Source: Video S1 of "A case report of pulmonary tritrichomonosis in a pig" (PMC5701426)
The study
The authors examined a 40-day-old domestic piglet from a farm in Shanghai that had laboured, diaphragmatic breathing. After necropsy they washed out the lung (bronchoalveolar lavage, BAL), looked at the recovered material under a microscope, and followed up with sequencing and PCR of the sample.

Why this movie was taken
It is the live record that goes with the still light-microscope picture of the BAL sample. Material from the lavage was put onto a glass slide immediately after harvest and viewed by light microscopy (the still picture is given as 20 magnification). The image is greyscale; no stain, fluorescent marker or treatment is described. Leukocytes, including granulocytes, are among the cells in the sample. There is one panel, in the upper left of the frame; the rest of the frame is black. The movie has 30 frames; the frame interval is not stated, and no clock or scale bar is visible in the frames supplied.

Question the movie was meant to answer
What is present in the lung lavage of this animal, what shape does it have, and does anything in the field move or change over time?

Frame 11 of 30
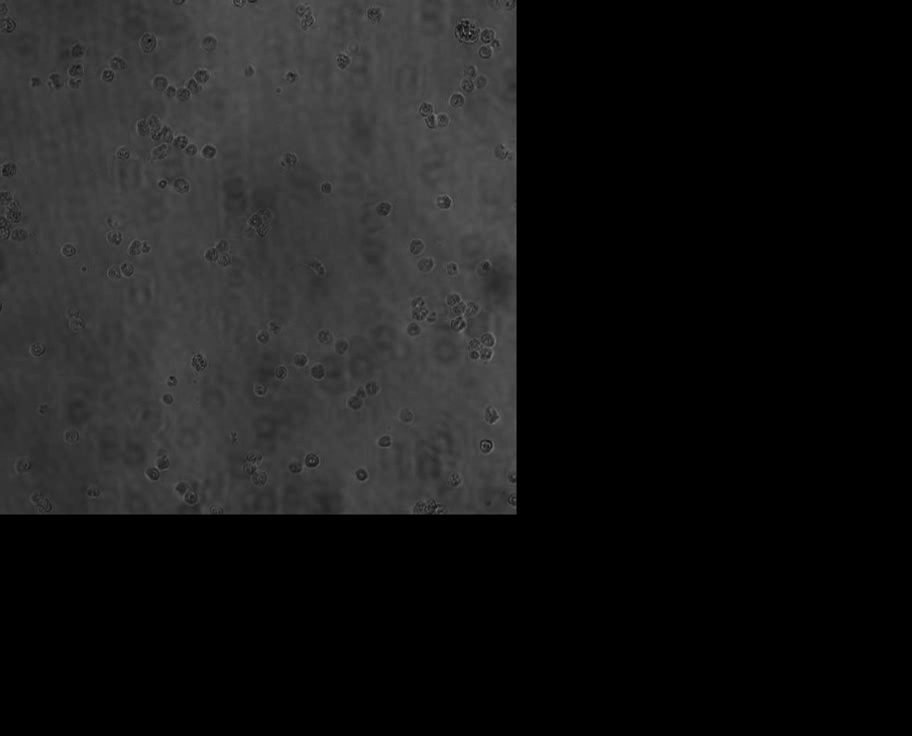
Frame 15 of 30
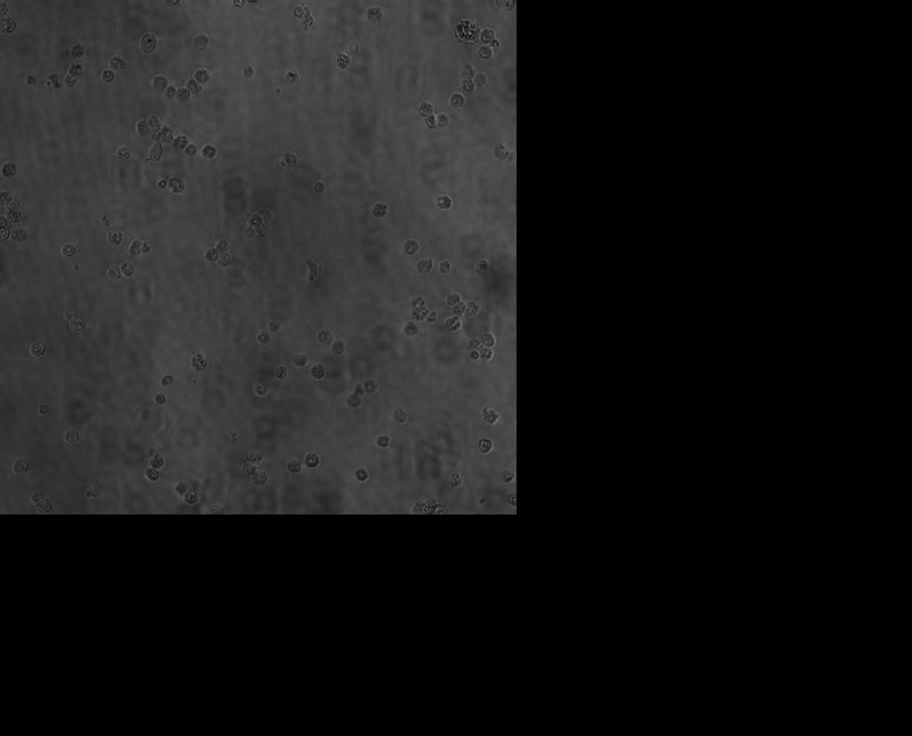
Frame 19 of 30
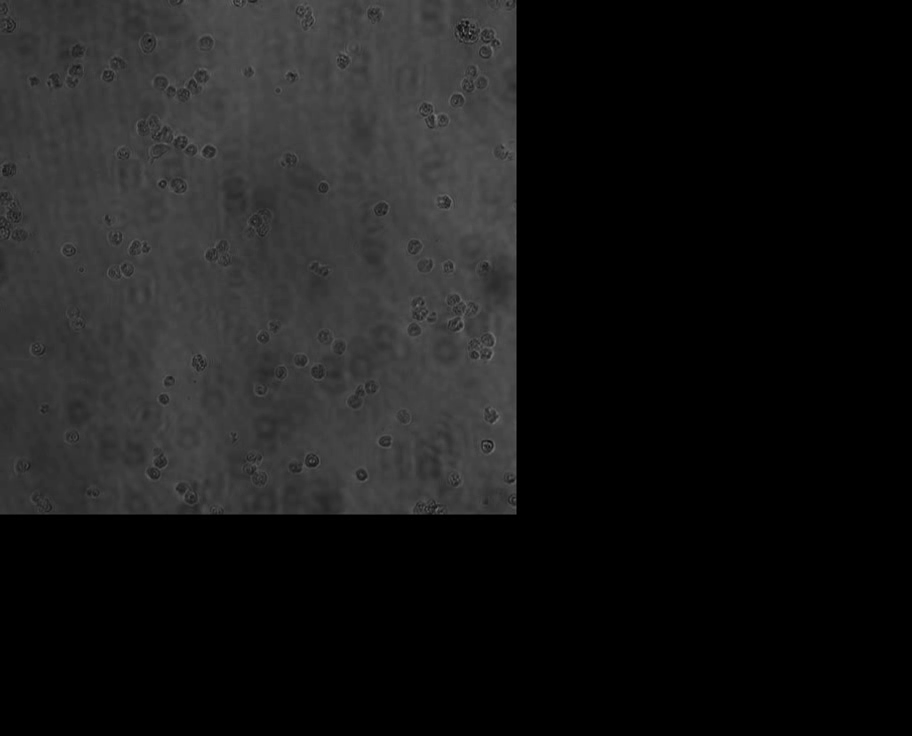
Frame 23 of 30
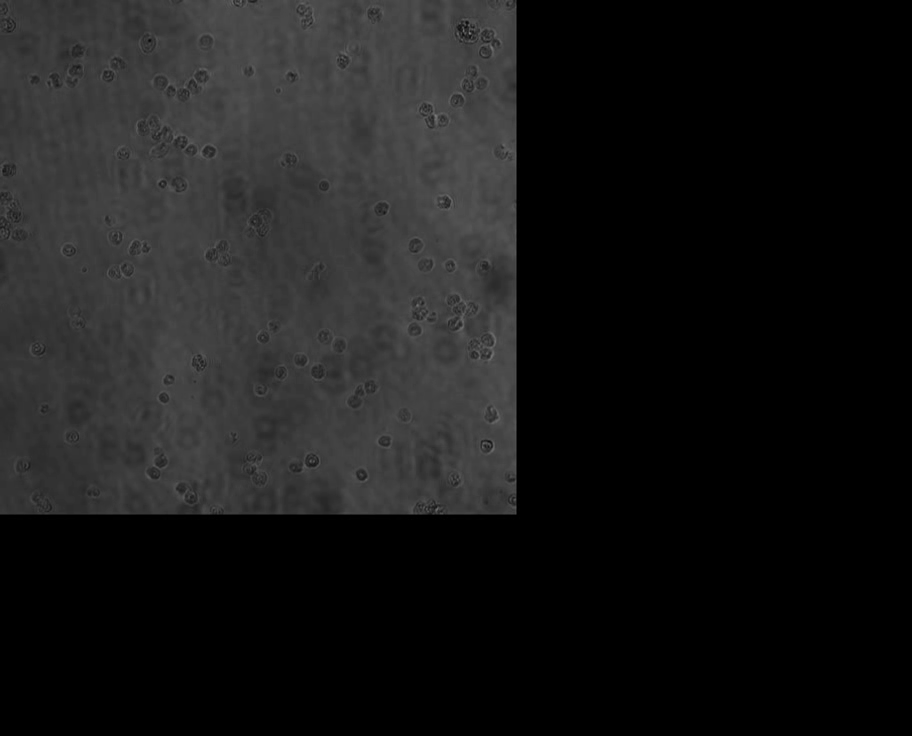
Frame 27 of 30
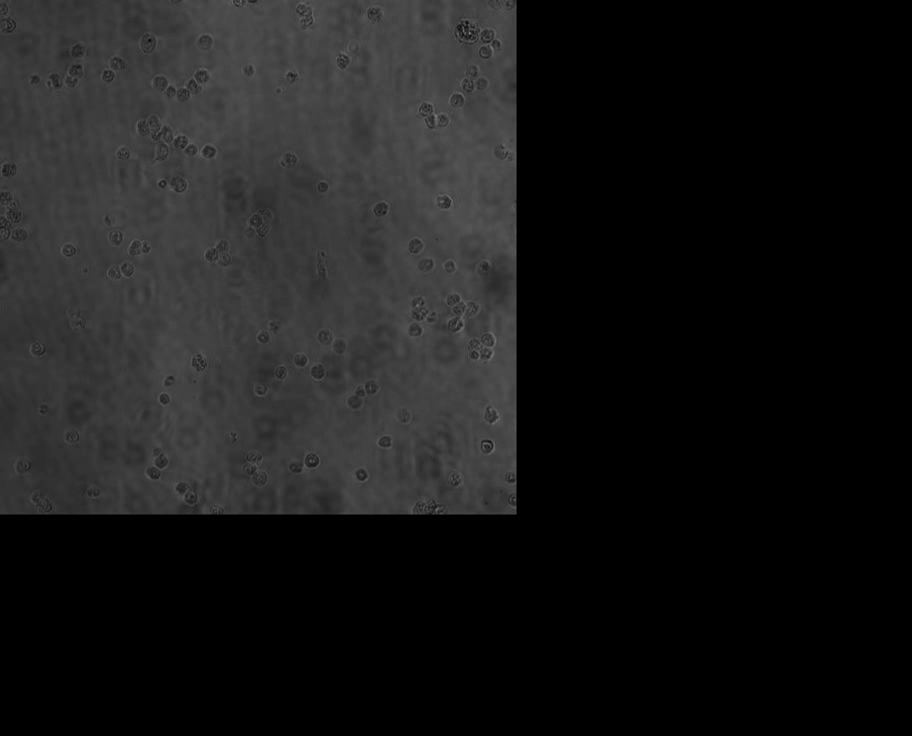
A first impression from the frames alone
One lastingly curved body with a fringe on its inner long side: possibly a strip of ciliated cells instead of one flagellate. Seen: the cell is arched in frames 9-10 and curves the opposite way in frame 17. It is an arc in frame 20 and an oppositely facing arc in frame 26, about half a turn later each time. One fixed curve carried round by rotation could explain this without active bending. In frame 19 it looks like about three joined lobes, and comb-like lines lie along a long edge in frame 23 and the inner edge in frame 26. Established knowledge: a detached ciliated airway cell carries cilia on its broad apical end, while a trichomonad's undulating membrane runs along the body. Inference: a side fringe fits a single columnar ciliated cell poorly, but fits a trichomonad or a short curled strip of several ciliated cells. The strip is an alternative the notes did not consider. Compression could exaggerate the lines.

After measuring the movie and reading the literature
Turning curved flagellate, not a ciliated strip
One slender cell turns round while often, but not always, bending to the same side; no fixed inner fringe was found, and the cell fits the single-celled parasite the authors named better than a scrap of ciliated airway lining.

What cannot be tested comes first: the flagella cannot be counted, no stain exists, and the DNA evidence is from the whole sample. This is one cell in one heavily compressed movie.

The first reader saw a lastingly curved body with a fringe on its inner side, and offered a strip of ciliated airway cells instead of a flagellate. The turning is real, the lasting curve is partly right, the fringe was not found, and the strip fits poorly.

The central body turns mainly clockwise. A dark knob on a thread turns with it and stays at the same end in 7 of 7 frames where it is visible. In a body-fixed view the cell bends to the same side in 18 of 22 frames, in 5 of 5 knob-checked frames from 10 to 18, and in 11 of 12 clearly bent frames. So the opposite arcs in frames 10 and 17 mainly reflect rotation; for 20 and 26 this also needs the doubtful 85-degree step at 22-23 to be tracked correctly. But frames 4-8, 14 and 23 bend the other way, frames 19-24 and 27-30 are mostly near straight or unstable, and the sharp print of about frame 7 is S-like. The curve is a habit, not a fixed shape. Flexing or rolling would do this; neither was tested.

Stripes are stronger on the inner side in only 9 of 22 frames. The same measurement found injected stripes in 20-22 of 22 at moderate strength and 15 of 22 when faint, so a faint fringe could be missed. The lobes have irregular spacing close to the 8-pixel codec blocks.

The dark body is 0.40 of a round cell's dark width; with the halo it is about 0.7. Fig. 1 shows one terminal thread longer than a leukocyte is wide. A row of columnar cells should be broader and a cilium shorter (established knowledge). A second moving body is pear-shaped with a stub. The paper's PCR shows eight of eight Tritrichomonas targets. Linking these to this cell is inference.

The worry itself is fair, because ciliary tufts can be mistaken for airway protozoa, and the paper does not discuss it. Known T. foetus anatomy covers the long flagellum and free tip. The knob may be a flagellar swelling or debris. The most likely answer is the ordinary motile tritrichomonad already reported.

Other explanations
1. Curled strip of several ciliated airway cells (about 4%). For: frequent one-sided bend, beaded look. Against: small width, single long knobbed thread at one end, straight and S-like phases, no edge-locked fringe (9/22 inner). No stain or nuclear count could be done.
2. Single ciliated cell or detached ciliary tuft (about 3%). For: known to be mistaken for protozoa in airway samples. Against: spindle with one long thread, no terminal tuft seen; a blurred tuft cannot be fully excluded.
3. Another flagellate, including another trichomonad (about 5%). The movie cannot separate it; the bulk sequence favours Tritrichomonas.
On the motion: (a) a rigid fixed curve turned in the plane is weakened by f4-8, f14, f19-24, f27-30 and Fig. 1; with rolling about the long axis it is not excluded, since rolling can flatten or flip a projected curve. (b) Active flexing with a side bias fits equally well. Frame interval unknown; not separated.
On the comb lines: codec block and ringing texture over real granules or membrane waves; the shares cannot be told.

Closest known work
Nearest: PMC5701426 (opened), the source paper. Same movie and same cell; it already calls it a flagellate. Left as new: only the pose analysis (same-side bend in 18 of 22 frames, no inner fringe), which is descriptive and from one cell.
PMC8630684 (opened, passages): T. foetus has three anterior flagella and a recurrent flagellum that forms an undulating membrane and ends in a free tip; spoon-like swellings of 0.5-2.5 um occur, more often on the recurrent flagellum. Differs: electron microscopy of cultures, no live pose analysis.
PMC3996290 (opened, passages): wet-mount BAL criteria separating ciliated cells (combed, uniform, synchronous cilia) from flagellates. Same question, human samples.
PMC4077114 (opened): detached ciliary tufts can be confused with protozoa. Different organism, no DNA evidence.
PMC10998815 (opened, passages): T. foetus with neutrophils; the passages held nothing on this motion.
PMC6558733 (not opened, abstract only): nested PCR for trichomonads in BAL.

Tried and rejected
Mask-based curvature: sign unstable because the halo enters the mask; replaced by a dark-weighted fit with bootstrap and 18 settings. Stripe test on the straight axis: 11/22 each way; redone against the curved midline with injected stripes. Frames 1-8 were first left out for compression; included later, f1-3 agree with the main bend and f4-8 oppose it. Local-background masks failed to isolate the central body in 3 of 3 frames, so the halo-inclusive size ratio mixes two background methods. Successive frames are not independent (lag-1 autocorrelation 0.30), so no p value is given.

